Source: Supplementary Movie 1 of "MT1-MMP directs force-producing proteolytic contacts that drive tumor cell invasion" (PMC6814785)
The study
The authors plate invasive human breast cancer cells (MDA-MB-231) on or in fibrous type I collagen and study invadopodia, the actin-based, matrix-degrading structures that these cells form where they contact the matrix. They use live imaging, electron microscopy, drugs, gene knockdown and laser cutting.

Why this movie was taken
It is part of the basic description of invadopodia in live cells, with no inhibitor added. The cells stably express Tks5-GFP (green), an invadopodial scaffolding protein used here to mark invadopodia. The cells sit on top of a thin layer (about 5-10 µm) of fluorescently labelled type I collagen (magenta). Single panel, both channels merged; overlap looks white. The asterisk marks the position of an unlabelled cell in the field. Spinning-disk confocal microscopy, one image per min for 1 h; the printed clock is hr:min, 00:00 to 01:00. Scale bar 10 µm.

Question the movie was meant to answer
How do the Tks5-positive structures and the collagen fibres at the underside of the cell behave over an hour, and how do the two relate to each other?

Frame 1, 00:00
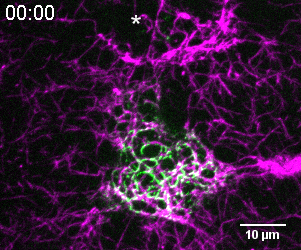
This MDA-MB-231 cell has already assembled many invadopodia along the collagen beneath it. Tks5-GFP forms curved segments, arcs and near-complete rings, about 2-5 µm across, rather than the dots typical of cells on gelatin, so the fibres probably template their shape.

In other work, Tks5 binds the membrane phosphoinositide PI(3,4)P2 and links it to the CDC42/N-WASP/Arp2/3 machinery that builds branched actin, while exocytosis delivers the surface collagenase MT1-MMP to the same sites (PMC7480108). An invadopodium can thus combine local proteolysis with actin-generated force. Only Tks5 and collagen are labelled here, so actin and protease activity must be inferred.

Much of the Tks5 coincides with collagen that borders rounded, collagen-poor openings, whereas the surrounding gel is a loose mesh of thin, mostly straight fibres. The match is not proportional: the brightest Tks5, on one limb of the inner loop of the largest ring, lies over only a thin, weak collagen strand. That strand may always have been thin, may be partly cleaved, or may lie partly out of the optical section. Collagen is also compacted under this cell and beside the unlabelled neighbour, which suggests that cells had gathered fibres before filming.

One frame cannot separate pushing, contractile pulling and degradation. The hour will test whether the rings persist, widen or break, and whether fibres move with them.

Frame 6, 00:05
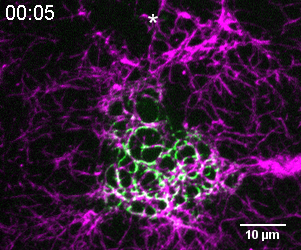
The cell is enlarging openings in the collagen beneath it, as Tks5-lined arcs and fibres move outward together. The upper opening widens from about 4 to 5-6 µm over five minutes, and several along the left side also round up. Faint, diffuse Tks5-GFP fills the upper opening, so cytoplasm probably bulges into it.

Collagen remains at many of the expanding rims and collects between neighbouring rings, while the distant mesh moves much less. That fits local displacement of fibres, probably by actin-driven pushing along the invadopodia. Cleavage may loosen the fibres, and recoil of tensed fibres after cutting could also widen the openings.

The bright inner loop becomes a crossbar inside a larger ring, now about 8 µm across, because its left limb loses much of its Tks5. The limb has not been cut: a thin collagen strand still runs from the bar's end to the wall below, at about the same strength as before. The scaffold is therefore leaving a fibre that persists. New Tks5 arcs inside a right-hand opening show that invadopodia are still assembling.

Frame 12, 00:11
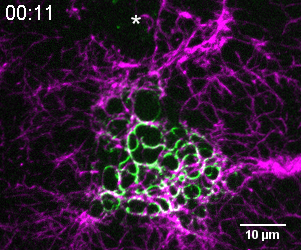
The cell keeps remodelling the collagen by widening some openings while starting new arcs inside others. The upper opening lengthens from about 6 to 7 µm as the fibre across its top shifts toward the outer rim and stays visible. Moving an intact fibre aside favours displacement there over complete digestion. The Tks5 along this rim is faint and patchy, so the opening's growth doesn't simply follow Tks5 level.

Within the large ring, a new Tks5 loop appears near the left wall from about 00:07, along a faint collagen strand, so the fibre probably guides where this invadopodium assembles. The crossbar bends and its Tks5 ends in a hook, but its collagen does not end there: one thin strand continues to the upper left wall and another, now almost without Tks5, still tethers the bar to the wall below. Rings at the lower left and lower right become rounder and more complete, but a central opening shrinks as surrounding structures rearrange, so expansion is not uniform.

Toward the unlabelled neighbour, collagen draws into a tighter, straighter bundle. This suggests tension, possibly contractile pulling by either cell, so not all fibre movement here need come from invadopodia.

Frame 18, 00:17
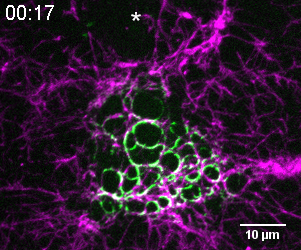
The cell is reshaping a large invadopodial ring into two compartments. The crossbar bows downward, its left end shifts about 1 µm toward the left wall and its small Tks5 hook is absorbed. By about 00:16 the Tks5 of the bar meets the lower arc of the new loop, giving a round ring roughly 6 µm across above a flatter lower chamber. The upper left part of this ring is a thin collagen strand, poor in Tks5, that already joined the bar to the wall; the new compartment therefore forms by bending and linking existing fibres. The thin tether to the lower wall becomes hard to follow from about 00:13, so its weakening may let the bar bow.

Elsewhere, the cell widens the opening at its upper left to about 5 µm, displacing the collagen border outward, and the lower-left ring broadens. The rightmost opening rounds up with collagen still on its rim but little Tks5, which again suggests that Tks5 level alone does not set expansion.

Invadopodia also turn over: the strand joining the large ring to the lower-left group loses its Tks5 over the first 2-4 minutes, while the large ring persists. Scaffold loss is therefore local, though Tks5 alone cannot show whether the underlying fibre was cut.

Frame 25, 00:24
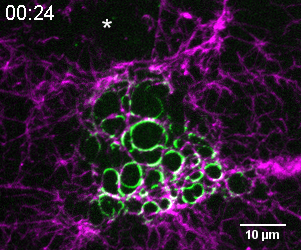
The cell keeps driving some rings outward at their neighbours' expense. The round central ring widens from about 6.5 to 8 µm, its Tks5-rich lower arc bowing into the chamber below, which flattens. At the lower left, a small ring's lower arc sweeps down between 00:17 and 00:19. The ring then grows to about 5 × 7 µm, while the ring beside it narrows. Rounded fronts invading neighbouring compartments fit local pushing, probably by actin polymerisation, better than uniform contraction of the gel.

The lower chamber's left wall loses much of its Tks5 while its collagen strand remains, so scaffold disassembly there does not require fibre loss.

The upper ring opens at its upper right around 00:22-00:23. A collagen rod with a free inner end swings from the gap back toward the outer collagen by 00:24, and the right-hand Tks5 arc is left ending free in the lumen. The rod's swing suggests that a strained fibre was cleaved or slipped. The arc itself carries almost no detectable collagen, so it was probably a weak part of the rim.

The neighbour's marker shifts about 6 µm sideways, along the edge of the gel rather than away from this cell. It says little about traction, so pulling by the neighbour remains possible near the upper ring.

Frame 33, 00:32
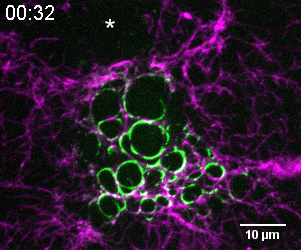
The cell keeps expanding its larger invadopodial rings by consuming the compartments beside them. The upper ring grows to about 10 µm. Its left wall sweeps across a narrow Tks5-lined pocket until a single wall remains, while collagen still marks much of its left and upper rim. On its right, the freed Tks5 arc persists for the whole interval as a hook projecting into the lumen, with almost no detectable collagen, so a Tks5 structure can hold its curve for minutes without a visible fibre. The central ring's lower arc advances 1.5-2 µm, reducing the chamber below to a sliver. This rate, about 0.2 µm/min, is slow for actin polymerisation, so the load from fibres, or their cleavage, probably limits it.

The lower-left ring becomes nearly circular, about 6 µm wide, and tilts its neighbour outward. Towards the lower right, an indented ring loses its inward fold between 00:25 and 00:27 and opens into one rounded lumen, as if a restraining fibre had slipped or been cut.

Turnover continues: Tks5 in that ring later becomes patchier, and several small arcs nearby fade while collagen strands remain. The scaffold thus persists mainly in the large rings.

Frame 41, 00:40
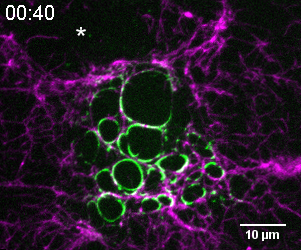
The cell's upper ring now overpowers the central one. Between 00:32 and 00:33 the free Tks5 hook on its right swings out, its tip moving about 2 µm in a minute, and settles along a thin collagen strand that becomes the new right rim. Such a jump, far faster than the steady growth, looks like the release of a strained structure. The ring then grows from about 10 to 11 × 12.5 µm, and the wall it shares with the central ring, bowed upward at 00:32, flattens by about 00:35 and ends about 1 µm lower. Collagen persists along this Tks5-rich wall, so an intact fibre is being displaced; which way it moves probably depends on the balance of forces across it.

The central ring meanwhile opens into the crescent-shaped pocket on its left. The collagen bridging a Tks5 gap in their partition fades by 00:35-00:36, and the lower remnant then curls inward as a free end. Cleavage followed by release of tension would explain this, though the fibre could have slipped out of focus.

Two lower-left rings absorb adjoining pockets as paired walls become one, the lowest by about 00:36 and the one above by 00:39-00:40. The left-middle ring also rounds up, consistent with outward force spread around its rim. By contrast, the ring right of centre elongates, probably squeezed between its neighbours.

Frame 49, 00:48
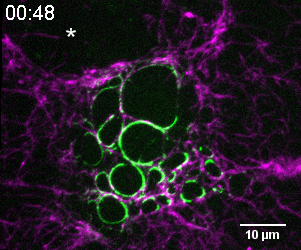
The cell finishes merging the central ring with its side pocket, and the merged ring then pushes back against the upper one. The partition's lower remnant lies down along the wall by 00:43 and is largely absorbed by 00:44, leaving at most a short stump. This fits the release of a fibre under tension.

The ring then deepens from about 8 to 9.5 µm. The left of the wall it shares with the upper ring, still carrying collagen, bows upward, reversing the earlier downward movement. The direction of fibre displacement therefore depends on the opposing loads. The upper ring still grows to roughly 13 × 14 µm, mostly by its right and upper edges, though Tks5 is weak on the right.

The small ring left of centre loses Tks5 along its inner wall from about 00:45 and elongates toward the collagen strand beside it, as if a restraint had given way. Right of centre, a compressed ring keeps Tks5 mainly as a crescent at its far end. Collagen persists between these small rings, so invadopodial disassembly here again precedes any visible fibre loss.

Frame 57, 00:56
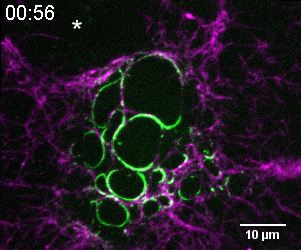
The cell lets the central ring dominate its neighbours: it grows from about 9.5-10 µm across to roughly 11 × 12 µm. Its upper wall, still carrying collagen, bows further into the upper ring, while its lower arc flattens the ring below, which widens sideways and loses Tks5 from the arc facing the contact. Such mutual deformation again fits outward pushing against shared walls.

Between 00:54 and 00:56, part of the central ring's left wall gives way. Just before, a stretch with strong Tks5 had almost no detectable collagen, and the fibres above and below it ended at the gap. The Tks5 arc then breaks up, leaves a spot inside the lumen, and the rim jumps 1-1.5 µm to a junction of collagen strands outside. Thinning or cleavage of the fibre probably came first, leaving the invadopodium to bridge the gap until it failed; the small ring alongside is squeezed narrower.

The upper ring's top advances about 2.5 µm, bowing the thick collagen bundle outward, although traction from the neighbour could contribute. Tks5 strengthens around the compartment at its left but fades to patches on rings towards the lower right, where collagen persists. Invadopodia thus assemble and disassemble independently.

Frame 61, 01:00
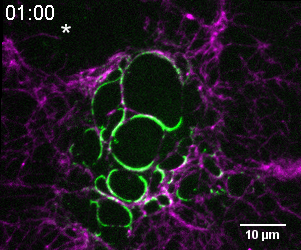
The cell ends the hour still pushing its central ring outward, while the upper ring scarcely grows. The central ring widens about 1 µm, mostly leftward where its wall gave way, to roughly 12 µm across. The Tks5 spot left in its lumen becomes a short hook joined to the rim and ends as a small remnant close to the wall, suggesting that a piece of the old invadopodium retracted onto the new one; it has not disappeared.

The squeezed small ring alongside opens into the compartment at its upper left: Tks5 disappears from part of its outer wall while a short collagen stub remains, consistent with a cut or slipped fibre. The lowest ring stretches toward its lower right, and its Tks5 breaks into patches along its lower and left edges. Tks5 also fades from parts of the left-middle and lower-right rings, so disassembly continues alongside expansion.

Over the hour, rings grew and merged as collagen-bearing walls moved with their Tks5. This supports invadopodia pushing fibres aside, with proteolysis probably releasing restraints, though neither actin force nor cleavage was measured directly.

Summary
This MDA-MB-231 cell assembles Tks5-bearing invadopodia along collagen fibres, then uses them to turn a dense mesh into a few large openings. In other work, Tks5 sites combine branched actin assembly with MT1-MMP proteolysis (PMC7480108); neither was imaged here. At 00:00, curved Tks5 segments and small rings outline many openings about 2-5 µm across. By 00:11 the openings have widened and rounded, with new arcs forming inside some, and by 00:17 a bowed crossbar fibre and linked Tks5 arcs divide the large ring. From 00:17 to 00:40, growing rings flatten or absorb neighbouring compartments, and collagen often moves with the Tks5 walls. The central ring merges with its side pocket between about 00:35 and 00:44. The upper opening grows from roughly 4 µm to about 13 × 17 µm, and the central ring ends near 12 µm. Tks5 meanwhile disappears from many smaller structures and from parts of larger rims, so expansion and scaffold turnover proceed together.

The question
The movie answers the question clearly for movement and partly for mechanism. Tks5 structures follow collagen as arcs and rings, persist for many minutes, and widen, merge or break while associated fibres move outward with them. Frames 00:00, 00:11, 00:32 and 00:48 show this progression; 00:48 and 01:00 show a collagen-bearing wall bowing between two rings. Outward displacement and mutual deformation favour pushing. Sudden openings at 00:22-00:23, 00:32-00:33, 00:35-00:36 and 00:54-00:56 suggest release of strained fibres, by cleavage or slippage. Collagen signal also falls by about half in parts of the gel away from the cell, probably from bleaching, so general dimming is not evidence of digestion.

Companion movies of this study, one cell each, support this reading. Tks5 arcs break into short pieces after CK-666 or cytochalasin D, openings keep enlarging after the ROCK inhibitor Y27632, and with the MMP inhibitor GM6001 rings form and persist but enlarge only modestly. Branched actin rather than ROCK-driven contraction is therefore the likelier source of force, with proteolysis aiding expansion. In this movie itself, neither force nor proteolysis was measured.

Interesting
First, the rings coarsen like a foam: fewer, larger compartments remain, and by 01:00 the smaller central ring bulges into the larger upper one. Unequal load or pushing strength across the shared wall could explain this. The coarsening is clear, the mechanical reading tentative. Cutting one shared wall by laser and tracking recoil, with and without Arp2/3 inhibition, would test it.

Second, Tks5 and collagen can part in either direction. Some strands lose Tks5 while collagen persists (00:05, 00:24, 00:48). Conversely, the upper ring's right arc (00:22-00:32) and the central ring's left wall (00:52-00:54) keep Tks5 with almost no detectable collagen, and both then jump outward to the next collagen strand. Perhaps the fibre thins first and the invadopodium bridges the gap until it fails. I am confident of the pattern, less of the cause, because two cases are few and thin fibres may go undetected. Imaging Tks5 with actin, MT1-MMP and a cleaved-collagen probe would help.

Third, faint Tks5-GFP haze within openings, such as the upper one at 00:11, suggests that cell body bulges through them, perhaps preparing for invasion. Confidence is low, because out-of-focus cytoplasm could contribute. Membrane labelling with fast z-stacks would decide.

